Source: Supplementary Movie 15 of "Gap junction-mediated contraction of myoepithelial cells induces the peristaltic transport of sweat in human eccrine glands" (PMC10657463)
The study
The authors isolate live eccrine sweat glands from human skin, stimulate them with pilocarpine (a cholinergic agonist), and image motion of the coiled duct by 3D confocal microscopy.

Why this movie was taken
Movies 14 and 15 compare pilocarpine-treated glands without and with carbenoxolone (CBX), a broad gap junction inhibitor. By order this is probably the CBX-pretreated gland, but no individual caption was available, so that is unsure. Nuclei are labelled with Hoechst 33342. Left: apparently the original image; right: a colour overlay, by analogy with related movies, with the starting point in green and another time point in magenta; complete overlap is white. The paper describes myoepithelial nuclei as elliptical and luminal nuclei as round. The clock (apparently min:s) reads 01:00 to 28:30 in the frames supplied. In the matching figure pilocarpine is added at 10:00; CBX is given as added at 0:00 there, but 30 min before pilocarpine in the methods. Scale not given.

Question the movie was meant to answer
Do the nuclei change position during the recording, and if so which ones, when and in what direction?

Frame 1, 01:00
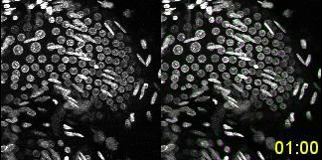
The secretory coil of a human sweat gland is a tube with two working cell types: luminal cells that secrete the fluid, and spindle-shaped, actin-rich myoepithelial cells lying over them against the basement membrane. In whole-mount human glands those cells run lengthwise along the tubule (PMC5479532), so their contraction should shorten the tube. Hoechst shows only nuclei, so contraction must be read from how nuclei shift. Here a mosaic of round luminal nuclei is crossed by bright elliptical nuclei, most lying roughly parallel, as expected of myoepithelial cells sharing one axis; that axis probably follows the tube. The slender nuclei scattered outside the mosaic are probably stromal or vascular, though shape alone cannot settle this.

In life, sympathetic nerves release acetylcholine onto muscarinic receptors, which raises calcium, driving secretion and myoepithelial contraction. Gap junctions could pass calcium-mobilising signals or depolarisation between cells, coordinating their shortening. Pilocarpine mimics the nerve; if this is the carbenoxolone-treated gland, the test is whether the wall still moves with that coupling blocked.

At 01:00, before the expected pilocarpine addition at 10:00, the gland appears to be at rest. Nuclei in the overlay coincide almost completely with their starting positions, with only faint fringes near the outer flank and lower edge. Round nuclei have smooth outlines and speckled chromatin, with no widespread condensation or fragmentation suggesting cell death.

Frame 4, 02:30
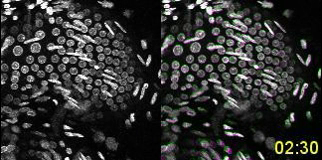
The gland stays at rest: over these 90 seconds, neither the myoepithelial nor the luminal nuclei move in a way that suggests contraction. The elliptical nuclei keep their tilt, length and spacing, and each round luminal nucleus keeps the same neighbours. The thin fringes now outlining many nuclei amount to a very small offset, alike in both cell types, so a slight drift of the whole gland or stage explains them better than myoepithelial shortening, which should draw some nuclei together and distort the luminal mosaic.

Fringing is somewhat stronger among the nuclei at the lower edge, outside the main mosaic. That tissue may be settling or less firmly held, but the motion is too small to assign to a cell type.

This quiet fits a gland with no agonist yet, assuming pilocarpine arrives at 10:00. It says nothing about gap junctions, because the myoepithelial cells have probably not yet been asked to contract.

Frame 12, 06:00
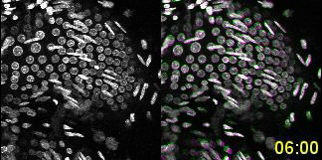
The gland shows no contraction by 06:00: the myoepithelial nuclei keep their tilt and the round luminal nuclei keep their neighbours. Both cell types near the outer flank have crept outward together, though the offset from the start is still less than a tenth of a luminal nucleus width. That slow outward creep is the opposite of what shortening would do, so it looks more like settling or gentle relaxation of the isolated coil than spontaneous contraction.

A few nuclei just beyond the outer flank, and one luminal nucleus at the mosaic's lower margin, look weaker than at the start without clearly moving sideways. They have probably slipped slightly out of the focal plane.

If carbenoxolone was added at 0:00, six minutes of exposure has not made the wall contract. The creep is too small and too unspecific to read as a loss of resting tone. If the gland was pretreated, this is simply a nearly steady baseline before pilocarpine.

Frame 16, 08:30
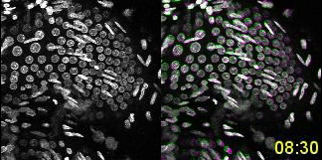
The gland is still at rest at 08:30. The myoepithelial nuclei keep their tilt and spacing, and the round luminal nuclei keep their neighbours. Luminal nuclei on the side away from the outer flank have shifted very slightly, together and without crowding, which looks like drift rather than pull from shortening cells.

What changed is mostly depth. Nuclei just beyond the outer flank that had faded at 06:00 are bright again, so the loss of focus I attributed to slow drift was at least partly reversible. Meanwhile, faint luminal nuclei appear at the flank's edge and one elliptical nucleus within the mosaic dims. Because myoepithelial cells lie outside the luminal layer, this would fit an optical section now passing slightly deeper through the tube. Slight swelling of the wall is possible, but the stable spacing argues against it.

If pilocarpine arrives at 10:00, this is close to the end of the baseline, so later movement must exceed this small drift and refocusing to count as contraction.

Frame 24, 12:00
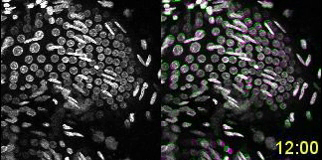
The outer part of the gland begins to draw back between 10:30 and 12:00, just after pilocarpine was probably added. Up to 10:30 its nuclei had crept outward; then myoepithelial and luminal nuclei together reverse, retreating by somewhat under a tenth of a luminal nucleus width, more than the tissue outside the gland does. No nuclei crowd visibly and no wave crosses the wall. The overlay hides this reversal, because the retreat largely cancels the earlier creep and returns nuclei towards their starting positions.

The timing and the joint movement of both layers fit a small myoepithelial shortening carrying the luminal layer along. A nudge from adding the drug would look similar, and nearby tissue moves a little too. The two largest round nuclei, on the side away from the outer flank, also approach each other, by about a tenth of their spacing.

Depth has shifted again: one elliptical nucleus among the luminal nuclei brightens, while two nuclei outside the lower outer flank fade in place. Nuclear positions cannot show whether calcium has already risen. If the gland is carbenoxolone-treated, this would be either a weak residual response or a mechanical disturbance.

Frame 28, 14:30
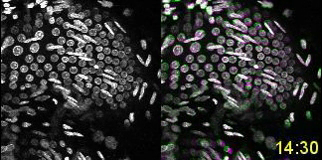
The small retreat of the gland's outer part continues until about 13:30 and then stops, roughly three and a half minutes after the probable pilocarpine addition. Myoepithelial and luminal nuclei move back together by about a further sixteenth of a luminal nucleus width, then hold. From 10:30 to 13:30 the spacing of nuclei along the myoepithelial long axis falls by only about one percent. The two largest round nuclei do not approach further, but one becomes slightly smaller and brighter, as if its chromatin were beginning to compact.

Isolated human sweat glands normally answer a muscarinic agonist with a visible, persistent contraction of the coil (PMC12061121), so a one percent shortening that stalls is far short of that. If gap junctions only synchronised cells that could each respond alone, blocking them might leave scattered local twitches; none is visible. Carbenoxolone may therefore leave only a weak start that does not recruit the rest of the sheath. Disturbance from adding the drug, a poorly responsive gland or an off-target drug effect would look the same.

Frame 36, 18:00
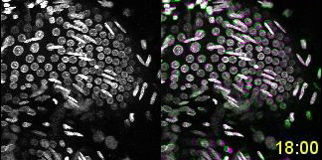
The gland holds its slightly drawn-back position from 14:30 to 18:00, about eight minutes after the probable pilocarpine addition. Myoepithelial nuclei keep their angles and spacing, luminal nuclei keep their neighbours, and the outer part eases outward by only a few hundredths of a nucleus width. The shortening that began after 10:30 therefore neither builds nor spreads. A brief twitch that fully relaxed between frames could be missed, but a progressive contraction could not.

A few luminal nuclei do change. One of the two largest, and a smaller one in the row below it, are now visibly narrower and brighter than before 10:30, while the round nuclei around them keep their size. In the largest, total Hoechst signal stays about the same, so the nucleus is probably compacting rather than leaving the section. Volume loss in a secreting cell, early death of single cells, or stress from repeated illumination could each do this.

The stalled movement fits blocked coupling but does not prove it. Luminal cells could still be secreting, since ion and fluid transport need not move nuclei visibly.

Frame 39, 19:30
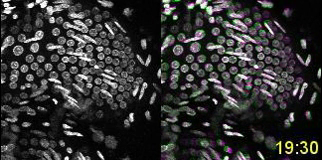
The gland does not move sideways between 18:00 and 19:30, about nine and a half minutes after the probable pilocarpine addition. Myoepithelial nuclei keep their tilt and spacing, and luminal nuclei keep their neighbours. What changes is depth: extra round luminal nuclei come into view along the outer flank and lower margin, most of them by 19:00, while those already visible stay put. The flank curves away from the optical section, so a slightly deeper plane would reveal more of the luminal layer there and alter the centre little.

Nuclei outside the lower flank brighten in place too. Because this separate, probably stromal tissue changes with the gland, a shared axial shift explains it better than myoepithelial shortening, although slight swelling or lifting of the wall remains possible. A similar change occurred at 08:30, before the expected drug addition, so it is not evidence of a pilocarpine response. A depth change this large without sideways movement also suggests that the retreat after 10:30 was not simply a product of refocusing.

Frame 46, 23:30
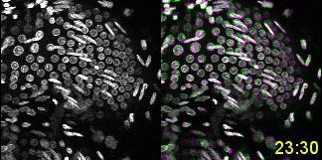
The gland's outer part starts to ease outward again between 19:30 and 23:30, reversing about half of the retreat that followed the probable pilocarpine addition. Elliptical and round nuclei near the flank move outward together, by less than a tenth of a luminal nucleus width, and neighbouring tissue follows only slightly. Both layers travelling as one fits slow relaxation or elastic recoil of the whole wall; continued myoepithelial shortening would pull the other way. No displacement passes along the wall as a wave.

The depth change described at 19:30 partly reverses. Round nuclei at the outer and lower margins dim, as if the section has moved back toward the outer myoepithelial layer. This back-and-forth, also present before the expected drug addition, fits axial drift better than progressive wall swelling.

The few compacting luminal nuclei grow smaller and brighter still, without shrinkage of their neighbours. The longer failure to contract makes slow pilocarpine entry a weaker explanation. Blocked gap-junction coupling remains plausible if this is the carbenoxolone gland, but an unresponsive gland or an off-target drug effect would look the same.

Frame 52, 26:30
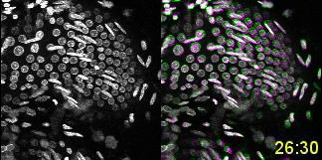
The gland's outer part keeps easing outward about sixteen and a half minutes after the probable pilocarpine addition. Luminal nuclei near the flank move out by about a sixteenth of their width since 23:30, and the myoepithelial nuclei beside them go nearly as far, so the wall moves as one sheet rather than one layer sliding over another. The direction is that of relaxation, not shortening.

Luminal nuclei at the lower margin fade almost in place, as do the probable stromal nuclei beyond it, whereas the upper flank changes little. This continues the refocusing seen at 23:30, but unevenly, so the tissue may be tilting slightly rather than only rising or sinking. Luminal fluid distending the tube could also push the wall outward, but the movement is too small to tell; secretion that drains freely would leave no trace here.

Isolated human coils stay contracted while a muscarinic agonist is present (PMC12061121), so relaxation this soon argues against a normal response. Blocked coupling through gap junctions still fits, but nuclear positions cannot show whether single cells received the signal.

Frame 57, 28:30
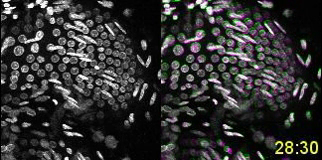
The gland ends the recording without a sustained contraction, about eighteen and a half minutes after pilocarpine was probably added. Its outer part has almost stopped easing outward and lies about where it did at 10:30, so the small retreat after that time has been undone. A few luminal nuclei at the lower outer margin, and a probable stromal nucleus beyond it, regain some brightness almost in place, mostly by 28:00. The fading I described at 26:30 therefore partly reverses, so any tilt was probably small fluctuation in depth rather than lasting deformation.

Most luminal nuclei still have smooth outlines and speckled chromatin, so widespread cell death is an unlikely reason for the quiet. At least three do not: one of the two largest, a smaller one below it and one toward the flank are compact and bright, which probably marks stressed or dying single cells.

If this is the carbenoxolone gland, the result fits a need for gap-junction coupling to recruit contraction. Carbenoxolone also has other targets, however: in arterial endothelium it blocks the release of calcium by IP3 itself (PMC9328419), and in retinal cells it probably blocks L-type calcium channels (PMC3146487). Recovery after washout, or contraction on directly raising calcium, would help separate these.

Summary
In the sweat gland's secretory coil, luminal cells secrete fluid and myoepithelial cells lying lengthwise over them contract. Acetylcholine, mimicked here by pilocarpine, acts through muscarinic receptors and calcium; gap junctions may pass the signal between cells. Only nuclei are labelled, so contraction must be inferred from their displacement.

From 01:00 to 10:30 the gland did not contract; its outer part crept slightly outward. Just after the expected pilocarpine addition at 10:00, myoepithelial and luminal nuclei together drew back by about an eighth of a luminal nucleus width, finishing by about 13:30. Spacing along the myoepithelial axis fell by only about one percent. The wall then held almost still until about 20:00 and eased outward again, so that by 28:30 the outer part lay about where it had at 10:30. Changes in brightness at the margins, at 08:30, 19:00 and 23:30, fit axial drift. Blocked coupling fits the weak, reversible movement but is not demonstrated.

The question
Yes, but only slightly. Nuclei of both types move together: outward to 10:30, back toward the gland's interior until 13:30, and outward again after about 20:00. Movement is largest near the outer flank. No wave is resolved. The overlay understates the retreat because it returns nuclei to their starting positions.

The retreat could be a weak residual contraction or a disturbance from adding the drug. Drift of similar size appears in the atropine-treated gland of Movie 7, so a movement this small cannot be called contraction. The companion Movie 14 appears to show the same stretch of gland. There, nuclei end about one nucleus width from where they began and the wall shortens by about ten percent along the myoepithelial axis, although about two percent of this came before 10:30. The present gland therefore lacks the large, sustained contraction, even if small twitches or movement in depth cannot be excluded. Which movie had carbenoxolone is inferred from their order and behaviour, and the order in which they were recorded is unknown.

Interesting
First, a few luminal nuclei compact. One of the two largest loses about a fifth of its area from 12:00 onward while brightening, with its total Hoechst signal nearly unchanged; a smaller one below it and one toward the flank do likewise. A changed section would not normally conserve the signal, so real nuclear shrinkage is likely, with moderate confidence. Volume loss in secreting cells, early apoptosis or light stress could cause it. A caspase or membrane-integrity dye, with unstimulated and less illuminated glands, would separate these.

Second, the small retreat starts within about a minute of the expected drug addition and reverses within twenty. It may be the response of the few myoepithelial cells reached directly by pilocarpine, without recruitment of the rest. Confidence is low. Adding vehicle alone, and imaging calcium in myoepithelial cells, would test this.

Third, the elliptical nuclei share one alignment throughout, and in Movie 14 the wall shortens mainly along it, with little change across it. This fits lengthwise myoepithelial cells shortening the tube, as their arrangement in whole-mount glands suggests (PMC5479532). Confidence is moderate. Actin labelling and 3D strain mapping would test it.

